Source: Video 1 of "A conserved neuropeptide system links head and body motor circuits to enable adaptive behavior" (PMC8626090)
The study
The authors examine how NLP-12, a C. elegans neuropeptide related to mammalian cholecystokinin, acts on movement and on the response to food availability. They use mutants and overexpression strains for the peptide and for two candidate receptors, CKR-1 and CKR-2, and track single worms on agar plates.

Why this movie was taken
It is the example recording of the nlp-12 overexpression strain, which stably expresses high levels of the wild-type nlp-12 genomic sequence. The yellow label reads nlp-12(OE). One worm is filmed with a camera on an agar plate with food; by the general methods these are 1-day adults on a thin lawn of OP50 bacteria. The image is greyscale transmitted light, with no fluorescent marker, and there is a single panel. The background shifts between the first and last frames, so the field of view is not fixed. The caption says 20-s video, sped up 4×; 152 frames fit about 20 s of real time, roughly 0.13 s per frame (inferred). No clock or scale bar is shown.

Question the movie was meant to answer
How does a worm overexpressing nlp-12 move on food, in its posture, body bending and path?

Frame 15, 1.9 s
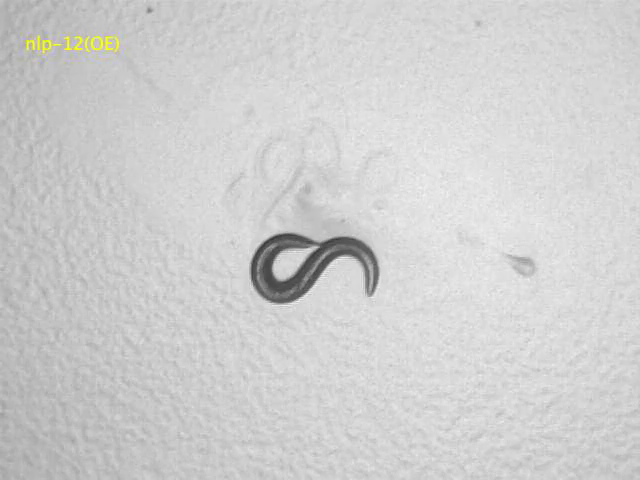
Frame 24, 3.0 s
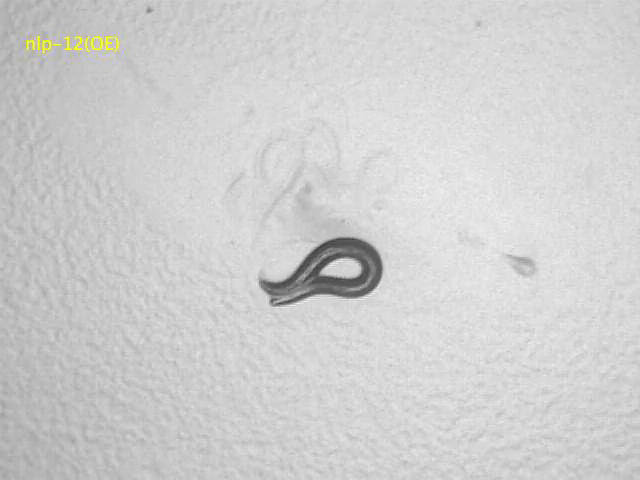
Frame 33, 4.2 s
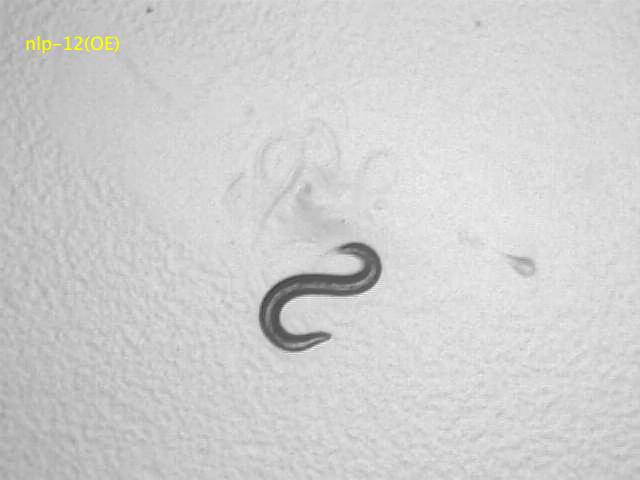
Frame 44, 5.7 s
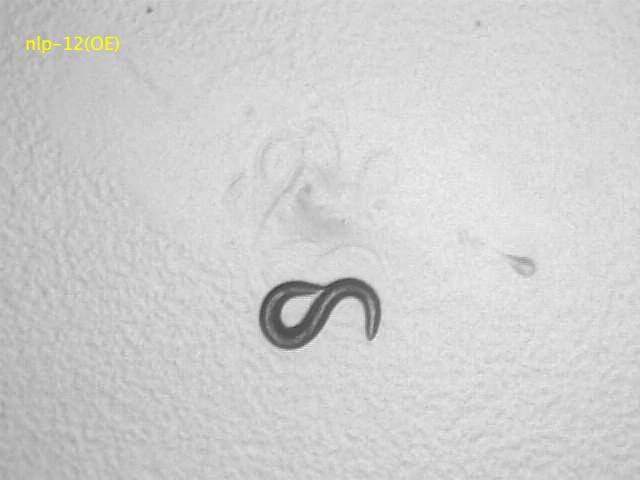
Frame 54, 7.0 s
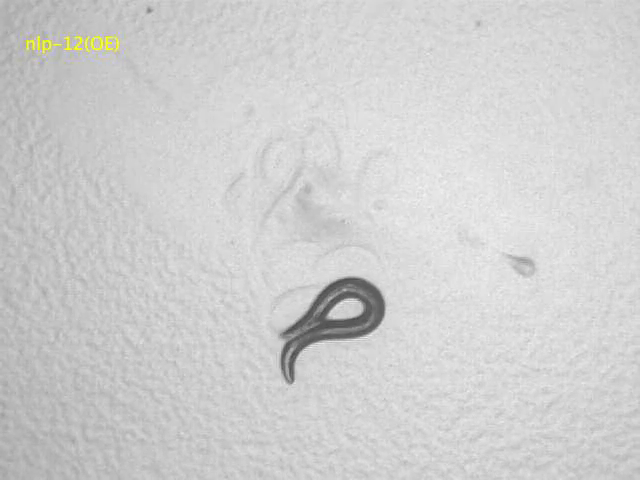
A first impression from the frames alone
Head-bend rhythm is lopsided: one face's half-cycle is consistently longer, and the coil occurs on that face. The logged trunk contacts (about 0.9, 2.6, 4.8, 6.4, 8.6, 10.5, 12.8, 15.0, 17.5 s) give intervals of about 1.7, 2.2, 1.6, 2.2, 1.9, 2.3, 2.2 and 2.5 s. They alternate short and long without exception. Intervals ending in contact by the odd-numbered bends average about 2.3 s, and those ending in contact by the even-numbered bends about 1.85 s. The summary's single mean of 2.1 s hid this. The only bend that tightened into a coil (bend 9) is on the slow face. Excess NLP-12 may therefore raise gain on both faces while leaving or exposing a dorsal-ventral imbalance, for example between SMDD and SMDV or in restraint by RME neurons. Wild-type deep turns are usually ventrally biased, so the slow face may be ventral, but the vulva is not resolved. A simpler cause is geometric: the trunk lies at a different distance on each side, so contact time is not a pure measure of neural phase. Timing error of at least one frame (0.13 s) makes the smallest differences weak.

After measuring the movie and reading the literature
Uneven left-right bend timing, in one worm only
In one worm making too much of a neuropeptide, bends toward one side lasted longer in three of four cycles (two of three without a final coil), but turn sizes were equal apart from the coil, and neither the cause nor which side is the belly could be tested.

Three tests the claim needs could not be run. Dorsal and ventral cannot be told apart; the only other movie of this strain is too coarse to time; and all nine bends touch the trunk, so there is no contact-free comparison. No cause is established.

What is seen is this. The worm crawls by bends so deep that its head meets its trunk nine times. The contact intervals alternate short and long in 8 of 8 cases (p=0.04), as the first reader said. Contact is a poor clock, so I fitted a midline to every frame but the blurred one, with hand-placed head tips at overlaps. At a quarter of the body length the successive half-cycles last 12.8, 15.9, 12.6, 16.1, 17.3, 16.8, 15.4 and 22.9 frames. The odd face is longer in 3 of 4 cycles, or 2 of 3 without the final coil (p=0.2). In the exceptional cycle the wave nearly stops at frames 80-82 with the head under the trunk. Because the pause follows a contact, the contact clock assigned it to the other face and made the alternation look perfect.

The slow face is not the stronger one outside the coil. Turn per half-wave is 4.2-4.8 radians on one face and 4.2-4.6 on the other, and peak curvature on the slow face is lower in 3 of 3 non-coil cycles. However, the coil, the strongest bend of all, is on the slow face, and path is only slightly longer there (4 of 4 cycles at 30% body length, 3 of 4 at 20% and 50%). SMDD loss makes worms circle (PMC6010301); the equal angles here argue weakly against such an imbalance.

The neck reverses within 3.4 frames of contact in 7 of 9 bends. The two exceptions are the bend with the head under the trunk and the coil, and both are long. This is correlation only: bends may touch the trunk near their natural end, and in an SMD ckr-1(OE) worm the head passes across the body.

Wild-type Video 9 shows no consistent side difference, but sides differ there by 1-2 frames too. Fig 1D is roughly symmetric and Fig 6C shows irregular nlp-12(OE) bands without measurement by side. Deep bends and coiling of this strain were already known (PMC4148232).

My reading is a modest timing asymmetry in one worm, perhaps from geometry and self-contact (about 50%), possibly chance (30%). The proposed neural imbalance is untested (15%).

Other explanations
1. Chance variation plus slowing: about 30%. For: p=0.2, 4 v 4; exception in cycle 3; even half-cycles go from 12.7 to 15-17 frames; wild type varies by 1-2 frames between sides. Against: cycles 1-2 nearly identical (12.8/15.9, 12.6/16.1); contact intervals p=0.04.
2. Dorsal-ventral imbalance of head drive (SMDD/SMDV, RME) exposed by excess NLP-12: about 15%. For: same side longer in 3 of 4 cycles; the strongest bend and coil are on that side; ckr-1 is in SMDs and RMEs, ckr-2 absent or variable in SMDD, DVA's single SMD synapse is on SMDVL. Against: cycle 3; equal turn angles; peak curvature lower on the slow face in 3 of 3 non-coil cycles. Untested: faces unidentified, no neural recording.
3. Contact-scoring or stage-move artefact as the whole cause: about 5%. Against: the first cycle (12.8/15.9), before the stage move, shows it in curvature. For, in part: contact scoring produced the false perfect alternation in cycle 3.

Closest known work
Nearest: PMC4148232 (opened, passages), same strain ufIs104, deep bends and occasional coiling, also on food; no side-resolved timing in the passages read. PMC8560089 (opened, passages): head bending slower than straightening, relaxation oscillator with proprioceptive threshold; asymmetry within a half-cycle, not between sides. PMC5030097 (opened, passages): large coils as body wave plus head-curvature pulse, ventrally biased omega and delta turns; same kind of coil, no half-cycle comparison. PMC6010301 (opened, passages): SMDD ablation or trp-1 trp-2 loss gives ventral circling; here turn angles are equal. PMC4854516 (abstract only): RME activity and head-bend amplitude. Left as new: only the half-cycle durations and path by side in one nlp-12(OE) worm. Four searches found no such report, which is a limited search.

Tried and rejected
Unanchored silhouette tracking lost the head at overlaps. Curvature at 10% body length gave extra crossings and was not used. Turn from wave speed times curvature suggested a net turn of up to about +0.8 rad per non-coil cycle toward the slow face, which would favour an imbalance; direct tangent angles contradict it, so I rejected it. Skeletons of Video 8 failed on folded frames. Stage shift was registered only roughly and two estimates disagreed before I added the crop offset, so path across frames 61-63 is approximate; durations and angles do not use it. The hand anchors near overlaps were placed by one reader and not repeated.

